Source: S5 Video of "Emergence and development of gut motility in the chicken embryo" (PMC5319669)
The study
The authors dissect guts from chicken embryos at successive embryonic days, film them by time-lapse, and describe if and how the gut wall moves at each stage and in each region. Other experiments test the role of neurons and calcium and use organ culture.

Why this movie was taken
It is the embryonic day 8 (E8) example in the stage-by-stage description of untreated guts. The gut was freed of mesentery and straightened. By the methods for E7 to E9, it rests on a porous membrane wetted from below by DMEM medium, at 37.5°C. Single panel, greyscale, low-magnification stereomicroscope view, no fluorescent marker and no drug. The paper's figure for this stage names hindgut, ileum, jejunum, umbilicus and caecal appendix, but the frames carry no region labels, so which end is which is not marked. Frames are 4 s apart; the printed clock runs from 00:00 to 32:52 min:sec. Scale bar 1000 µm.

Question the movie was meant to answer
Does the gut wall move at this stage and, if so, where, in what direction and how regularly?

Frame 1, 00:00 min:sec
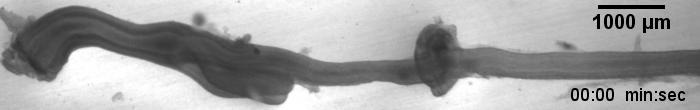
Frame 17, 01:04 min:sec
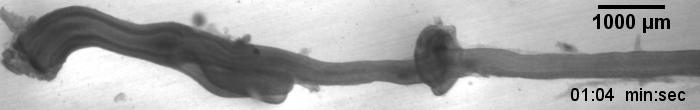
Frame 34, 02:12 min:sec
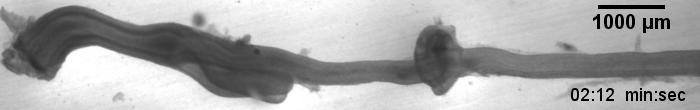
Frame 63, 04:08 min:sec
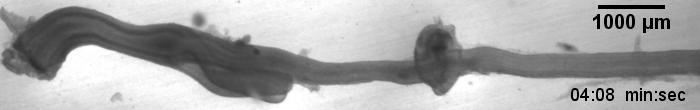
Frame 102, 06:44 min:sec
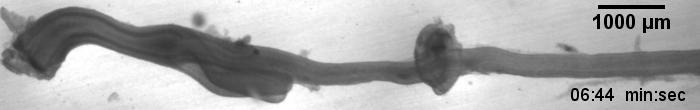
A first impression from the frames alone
A slower source survives beside a faster neighbour without being captured. By my notes the hindgut beats every 30-31 s late in the film and the caecal-base source every 43 s. Opposing waves stop where they meet, and this persists from about 22 min to the end. In a uniform refractory sheet the faster source should gain ground each cycle, by roughly half the wave speed times the interval difference. At about 20 µm/s and 12 s that is around 100 µm per cycle, enough to capture a neighbour a millimetre or so away within minutes. Survival of the slow source therefore points to a conduction block, a calibre or branching mismatch at the junction, or decay of hindgut waves before arrival. Extinction by refractory muscle alone would not explain it. The block is inferred; only wall motion was seen.

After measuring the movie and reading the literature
Two gut rhythms meet; the faster never takes over
In one day-8 chick gut the hindgut beats every 31 seconds and the region beside the caeca every 42 seconds, and for the last 15 minutes their waves meet within a narrow zone that hardly moves, although in uniform muscle the faster beat should have taken over within minutes.

What cannot be shown here comes first: the cause. Wall motion does not reveal conduction, coupling or refractory period, and the deciding tests (calcium imaging across the junction, a cut through it) are not in these films.

What is seen, in one day-8 gut, is two neighbouring regions keeping different time. In the last eleven minutes the hindgut contracts about every 31 s and the tissue beside the caecal base every 42.4 s. The slow source sits half a millimetre rostral of the meeting site and sends waves both ways. It beat near 40-45 s from the opening minutes, earlier than the first reader said; the hindgut later sped up from about 38-40 to 30 s.

In uniform muscle the faster source should reach the slow one within two to six minutes. From frame 270 to the end the meeting site instead stays near x=180-182. Most variants show a slow drift of 0.5-1.3 px/min toward the slow source, a tenth or less of the predicted 13-22, so gradual capture over a longer film is not excluded. In 20 slow cycles no dependence on hindgut arrival was found, with good power only above about 2 s. Surplus hindgut waves end near the junction, 6 against about 5 expected.

So the observation holds and a uniform sheet is excluded. The claim that refractory muscle cannot explain it fails: an imposed refractory step keeps the slow source alive, though the gradient I tried did not fit. Weak coupling, a block, fading waves, or caecal overlap remain. Movement near the junction is only about 1.5 µm, and the lower edge there gives no boundary. Early on, the hindgut itself lost waves before the junction, which speaks against the junction as the sole site.

Of four other guts analysed, one (S7, E8) shows the rate step, as a graded, wandering zone; none shows a fixed site.

The paper's Fig 4 already plots faster hindguts than ilea at E8, as unpaired group data, but the text has hindgut waves running through the ileum, and its E8 map appears to show another gut. Rate steps with terminating waves are known in adult intestine. What is left is the setting, and the contrast with the chick caecum, where faster sources capture slower ones.

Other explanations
1. Weak coupling, structural or calibre block at the junction. For: site coincides with the confluence. Against: E6 shows a near-common rhythm across it; rate loss also occurs away from it. Not tested. 0.25.
2. Decay of hindgut waves before arrival. For: top-edge rms falls from about 0.28 px at x=110 to 0.09 at x=170. Against: overlapping caeca may hide motion, and the minimum is where two rhythms interfere. Not tested. 0.15.
3. Projection, caecal rhythm or passive drag. For: caeca overlap the ileum; a later paper reports caecal waves at E8 (PMC8874353); movement is about 1.5 µm; bottom edge uninformative. Against: 42 s waves continue into exposed ileum at x 300-315; the source paper saw no caecal motion and no closed caecal muscle ring at E8. 0.2.
4. Uniform refractory medium: rejected for this film.
5. Splice, compression or random noise: rejected for the two rates; drift estimator validated.

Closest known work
Nearest: PMC7494877 (passages read): adult small intestine, frequency steps at points of low coupling with periodic wave terminations. Same: rate step with lost waves. Differs: ICC network, no opposed waves, adult.
PMC11903454 (passages read): chick caecum, faster sources reset slower neighbours. Opposite outcome, within one caecum, mostly E12.
PMC8874353 (sections read): maps of wave origins E8-E12; caecal waves at E8, autonomous caeca at E12. No hindgut-ileum mismatch in the parts read.
PMC9465477 (passages read): uniform stochastic refractory model; sources drift.
PMC4740389 (opening only): weakly coupled intestinal oscillators.
Left as new: opposed waves at the embryonic hindgut-caecum junction with a slow source not captured, in 1 gut.

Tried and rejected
Intensity map: silent from x 160 to 270. Bottom edge at the junction: no usable boundary. Raw defect list: too noisy, net counts only. Phase-response test: no effect, but blind below about 2 s. Smooth refractory gradient in the automaton: did not reproduce the data. S7 boundary: wanders, edges disagree. S4, S6 counts: no stable step. S8 not analysed. Eight literature searches: none gave a paper on this junction in the embryo.

